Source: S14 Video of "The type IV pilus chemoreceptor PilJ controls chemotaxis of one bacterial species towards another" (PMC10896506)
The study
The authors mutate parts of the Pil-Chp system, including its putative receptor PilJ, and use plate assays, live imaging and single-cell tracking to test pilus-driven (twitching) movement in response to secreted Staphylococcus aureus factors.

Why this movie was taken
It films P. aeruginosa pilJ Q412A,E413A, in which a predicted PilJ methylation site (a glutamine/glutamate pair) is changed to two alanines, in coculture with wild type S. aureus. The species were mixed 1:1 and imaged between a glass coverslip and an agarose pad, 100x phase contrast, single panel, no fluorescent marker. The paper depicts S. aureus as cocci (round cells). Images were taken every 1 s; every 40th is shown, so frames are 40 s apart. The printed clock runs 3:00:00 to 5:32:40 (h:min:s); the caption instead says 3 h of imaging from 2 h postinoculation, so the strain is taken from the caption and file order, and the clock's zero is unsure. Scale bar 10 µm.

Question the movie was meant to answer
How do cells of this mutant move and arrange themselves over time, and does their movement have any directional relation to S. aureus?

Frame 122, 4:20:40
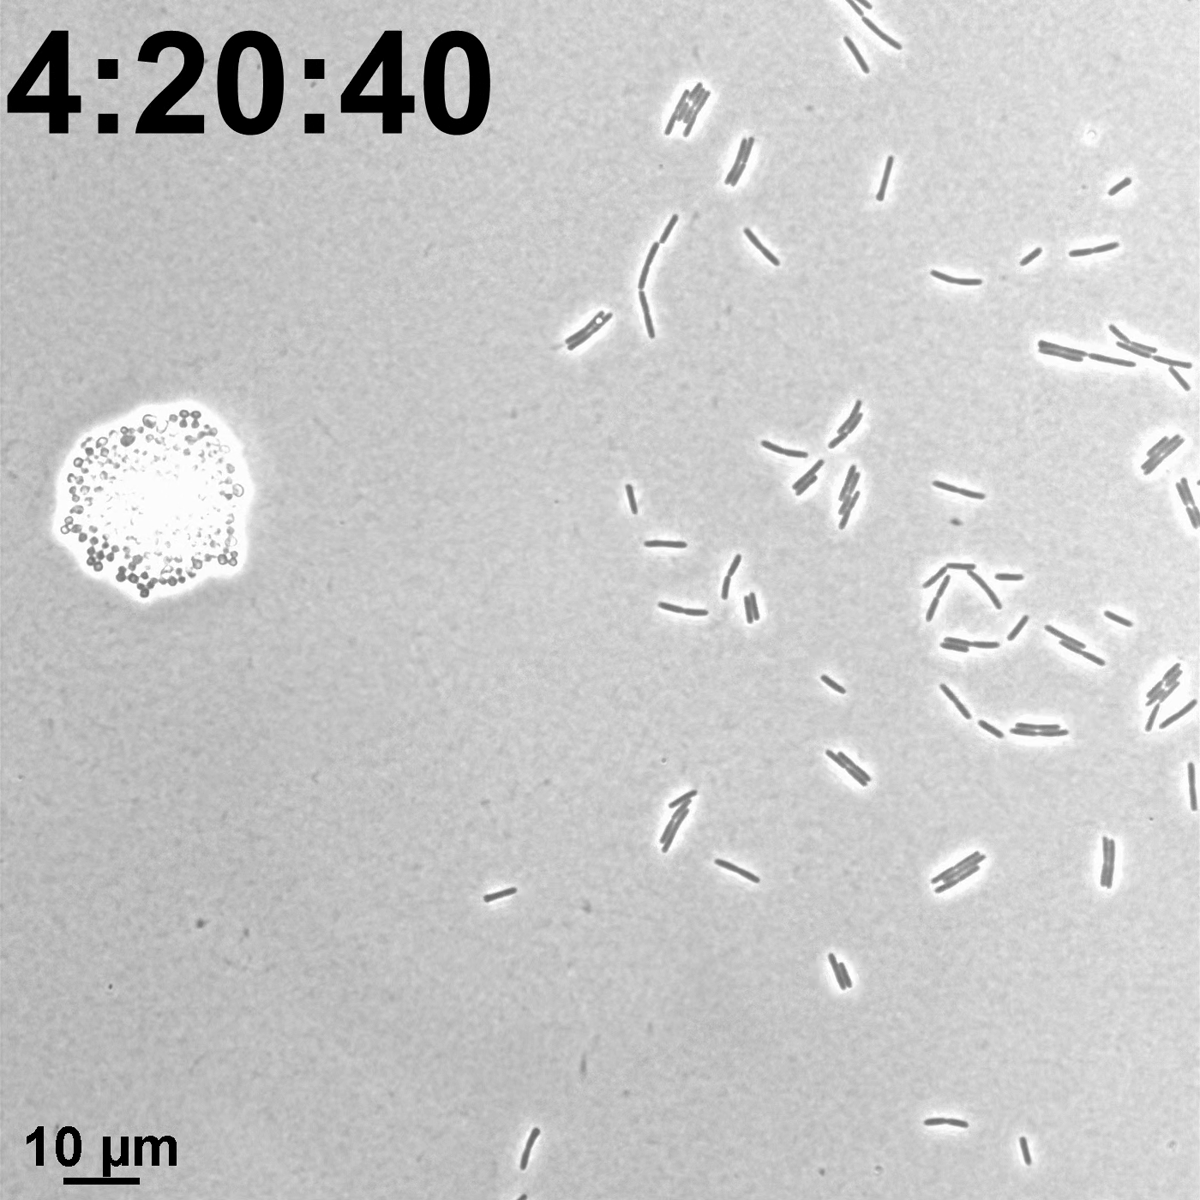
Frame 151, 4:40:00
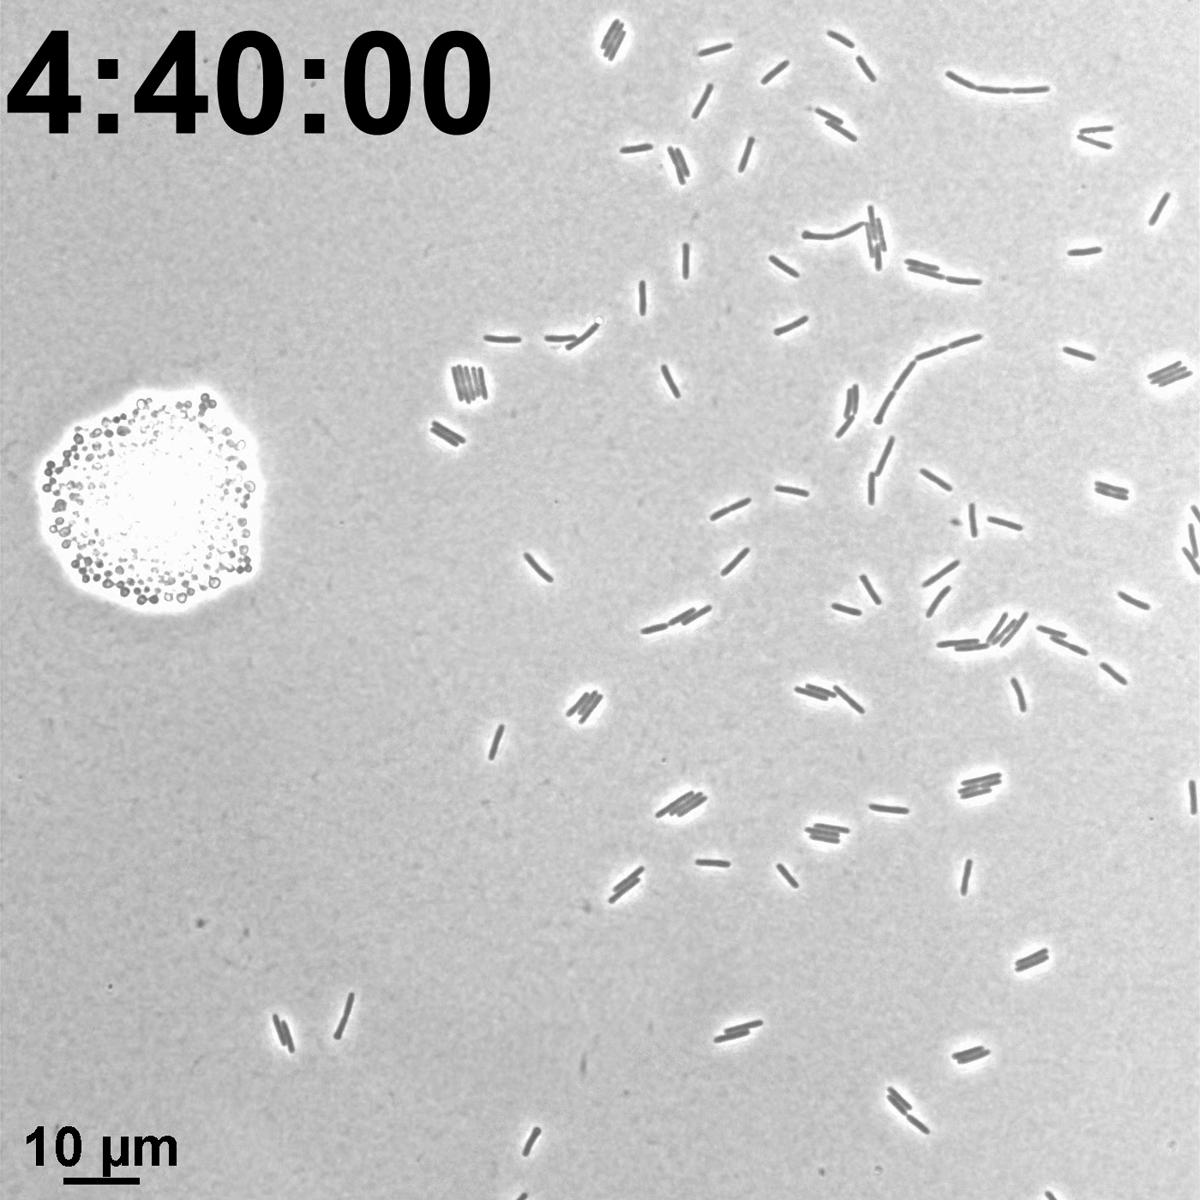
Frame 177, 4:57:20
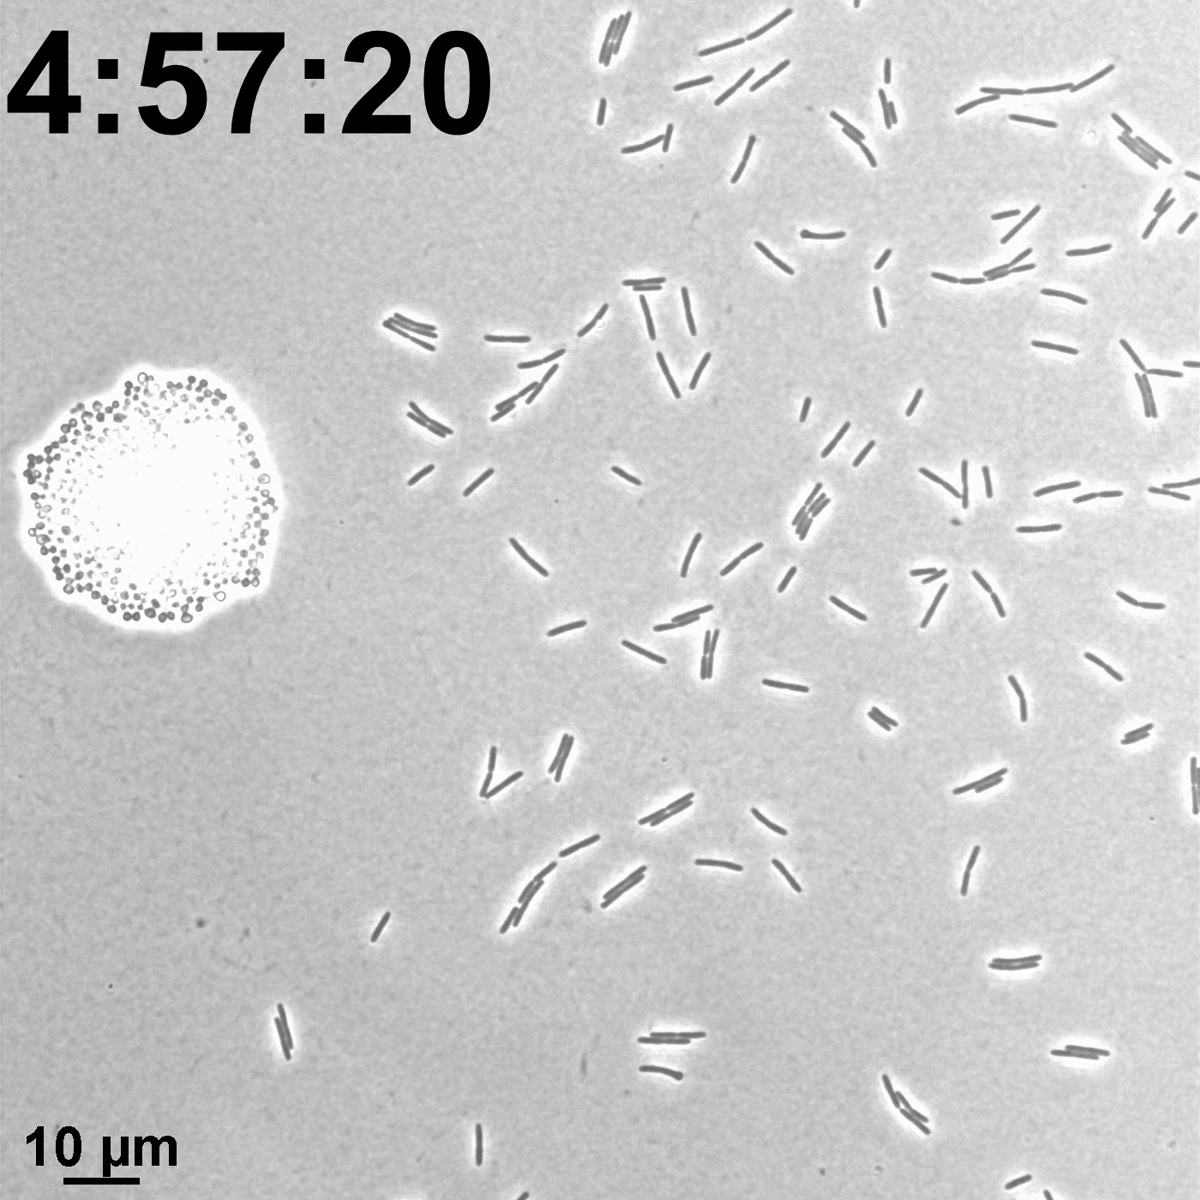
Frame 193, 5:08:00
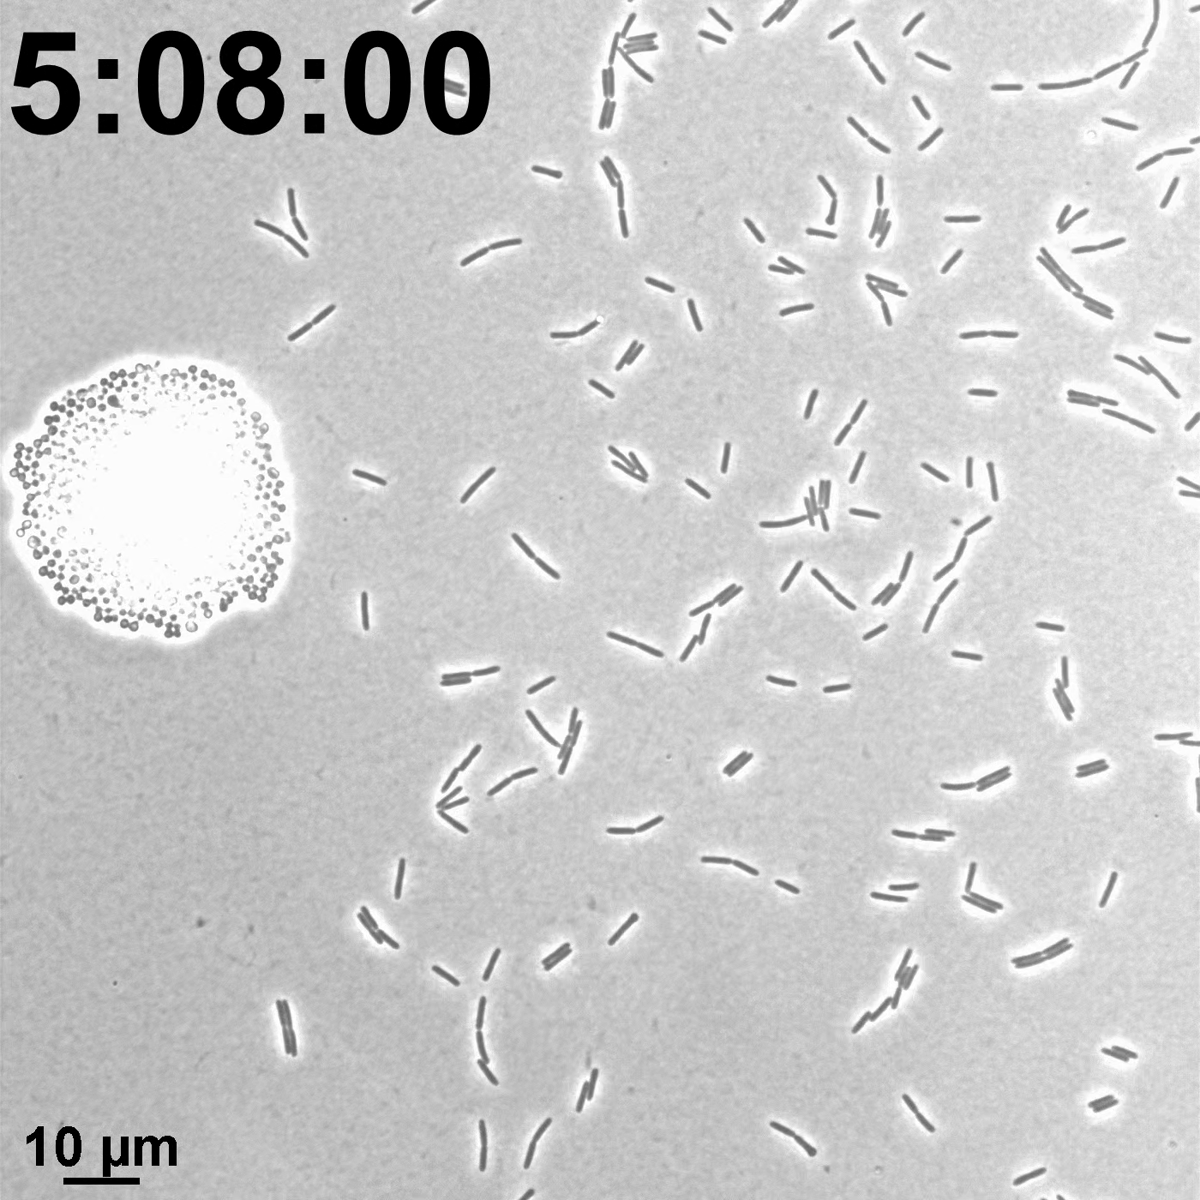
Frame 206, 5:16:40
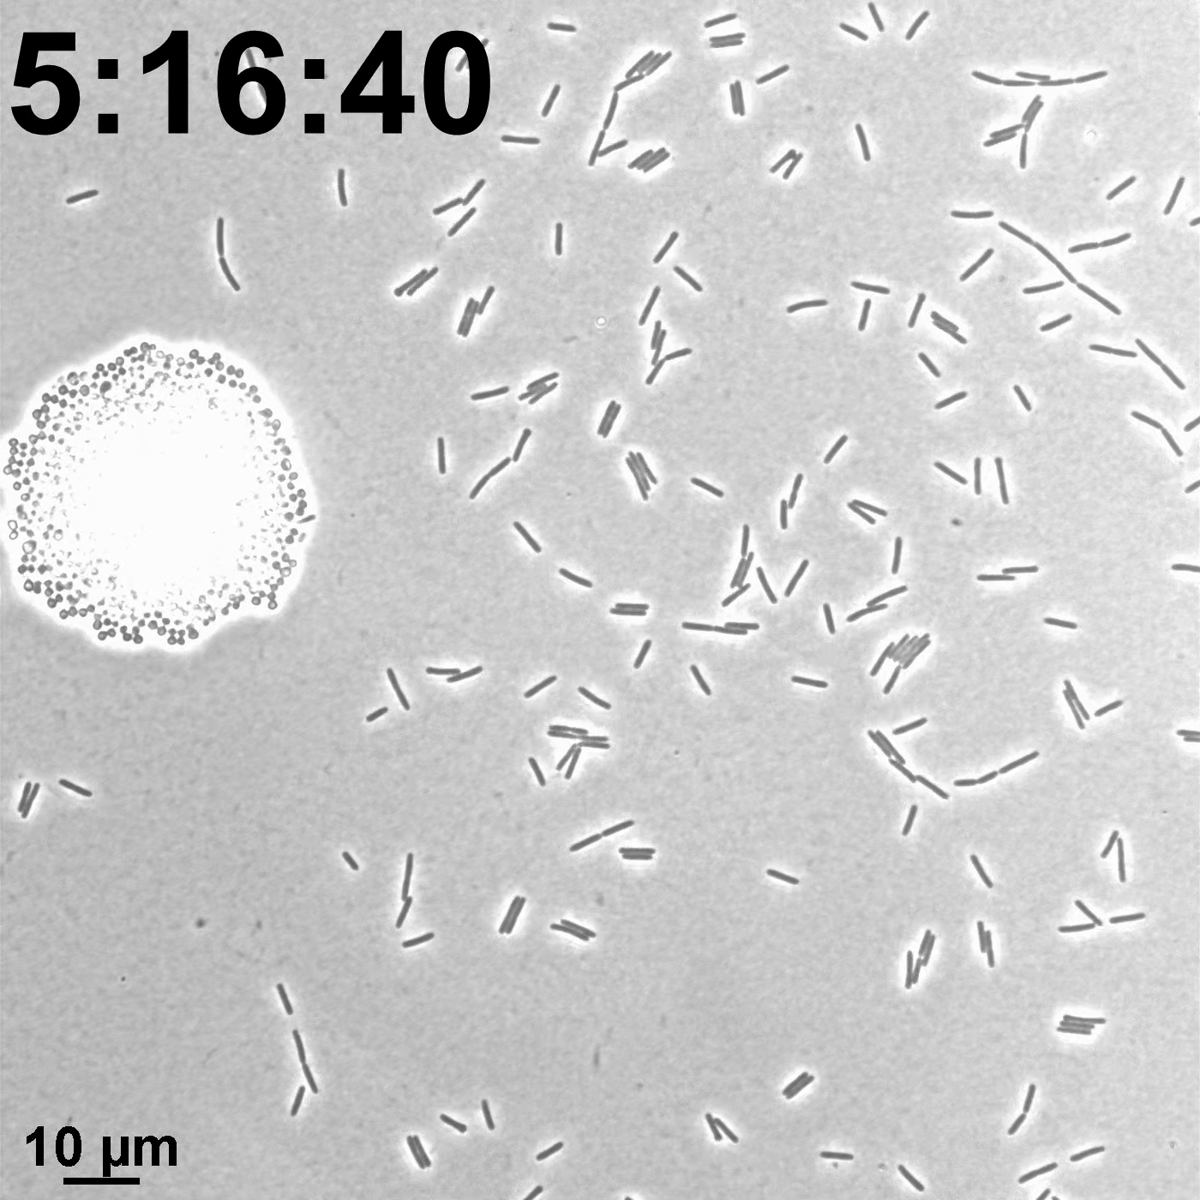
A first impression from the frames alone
Runs seem concentrated in short, probably newborn rods, while elongating rods stay put. Seen: many far movers are short. Examples are the daughter that runs about 15 µm after an apparent division by 4:20, the two short rods that close in by 4:57, and the short rods that make the first contacts at about 5:02 and 5:10:40. Several solitary rods facing the colony meanwhile lengthen from about 4 to 6 µm almost in place. Known: P. aeruginosa daughters can differ in second messengers that govern pili. Inference: motility may be gated by the cell cycle or by time since division, so whichever cells reach S. aureus could be selected by age rather than by sensing.

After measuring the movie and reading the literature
Daughter cells often run just after separating
In this hypermotile Pseudomonas mutant growing beside S. aureus, rods mostly sit still while they grow, and in 42 of 44 tracked divisions at least one daughter left its place within a few minutes of separating, which fits the finding that short cells make most of the moves.

Two things come first. Whether daughters separate and then move, or move and so separate, cannot be told from frames 40 s apart. And the mutant filmed alone (S13) does not support the division result: a daughter left in 1 of 4 divisions. What follows applies to this mutant beside S. aureus.

Pseudomonas aeruginosa crawls with type IV pili. This PilJ mutant scatters as single rods, so births can be followed. The first reader saw that far movers are short and that long solitary rods stay put. That is confirmed. The share of isolated rods vacating at least 2 µm of their footprint per frame falls from 44% in the shortest to 10% at 6-6.8 µm, with a small rise at 6.8-8 µm. In 105 growing tracks, movement fell with growth in 49 and rose in 15.

Length looks more like a clock than a cause. In 44 tracked divisions, at least one daughter was gone within four frames in 42. Of 63 daughters seen in place, 38 left in that time, against 10 of 76 sham windows in the same parents. Parents had moved in 2-7% of frames; daughters moved in 44% of first frames and 7% at 8-12 frames, with 12% at 12-20. Rods already at rest restart at 1.7% per frame, with little dependence on length. In a joint model age counts and length does not, though its birth set includes some chance encounters.

Passing cells contribute. The effect holds with no neighbour within 2 µm (22/43 against 6/57) and weakens beyond 4 µm (7/18 against 2/25; in S15 9/19 against 6/27, not significant). Tearing apart by movement remains the main rival, although daughters still in place later also leave faster than resting rods.

The flagellum-less mutant S15 repeats the pattern, 16 of 18 divisions, so the flagellum is not needed. Wild type alone and ΔpilK show shallow and modest length trends; their divisions were not measured.

The mechanism offered by the first reader is only partly supported. Runs follow recent separation. Unequal daughters are not needed, but the test is weak. Runs show no attraction to S. aureus in this movie; S15 newborns lean towards it in only ten runs. First contacts were not traced to births, so selection by age is untested.

The parts of the paper I read report elongation, movers and resters, and no bias; S3 Fig was not opened. The nearest opened paper finds pilus machinery installed at division sites. Any cause, including release of opposed pulling by old poles, is inference.

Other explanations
1) Movement tears daughters apart, so time zero is set by movement. For: peak in the first frame (28/63). Against: daughters still in place at ages 1-3 leave at 10/67 cell-frames versus 45/2687 for resting rods; constriction is visible a median 3.5 frames before. Not excluded; about 40% as main driver of the first-frame peak.
2) Length (drag, adhesion). For: raw slope; 0/123 restarts at 6.8-8 µm and 3/108 at 2.8-3.6. Against: hazards between are flat (1.2-2.2%), age beats length, and the longest rods move slightly more. About 15%.
3) Collisions or neighbours. For: passing cells in several filmstrips; effect shrinks with isolation and is not significant in S15 beyond 4 µm. Against: 22/43 vs 6/57 beyond 2 µm in main. Contributes; about 15% as whole cause.
4) Unequal daughters with different second messengers. Fates 2/21/21 are near what independence gives (about 3.5/18/22.5, my arithmetic), but events in which both left at once were missed and absent siblings were counted as gone, so this is weak. About 15%; untested.
5) Selection: strict parents had to stay trackable, and sham windows come from those tracks, which favours resting. Against it as the whole story: the link-free length slope and resting hazard do not use this selection. About 5%.

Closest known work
Nearest opened: PMC5285504 (Carter 2017, passages): pilus machinery is recruited to future division sites and is proposed to leave both daughters poised to extrude pili from new poles. Left as new: an observed rise in twitching at separation, its decay in minutes, and outward first steps, in one mutant. The outward direction does not itself favour new-pole pulling.
Also opened as passages: PMC10519157, PilG/PilH set pilus polarity, no division timing; PMC7042694, PA14 daughters often detach after division, not a surface run; PMC3861689, daughters differ in c-di-GMP and swimming, pili only speculated; PMC5515259, twitching types and FimX, no age link.
Not opened: PMC11371657 (abstract). The asymmetric-division touch-seed-and-go work is recalled only; a check did not return it and it may overlap.

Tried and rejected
Fractional overlap score: replaced, as it exaggerates short cells. Length as direct cause: not supported with age included. Sibling asymmetry: not needed, but weakly tested.
Direction to S. aureus: steps >2 µm have mean cosine -0.004 +/- 0.036 (2.8-4.2 µm), 0.041 +/- 0.038, and -0.147 +/- 0.046 for 5.4-8 µm rods (slightly away). Newborn runs -0.07 +/- 0.18. S15: -0.096 +/- 0.053, 0.132 +/- 0.059, -0.068 +/- 0.092, and newborns 0.42 +/- 0.15 (n10), so an attraction of newborns there is not excluded.
Other results against: in the loose birth set movement rises again at ages 40-80 frames (0.176, 7 cells); S15 parents moved in 18% of frames 20-40 before separation; S13 growing tracks 1 fell, 1 rose. Checks failed and were redone. Not done: strict-set regression, divisions in S1/S8, births of first-contact rods.

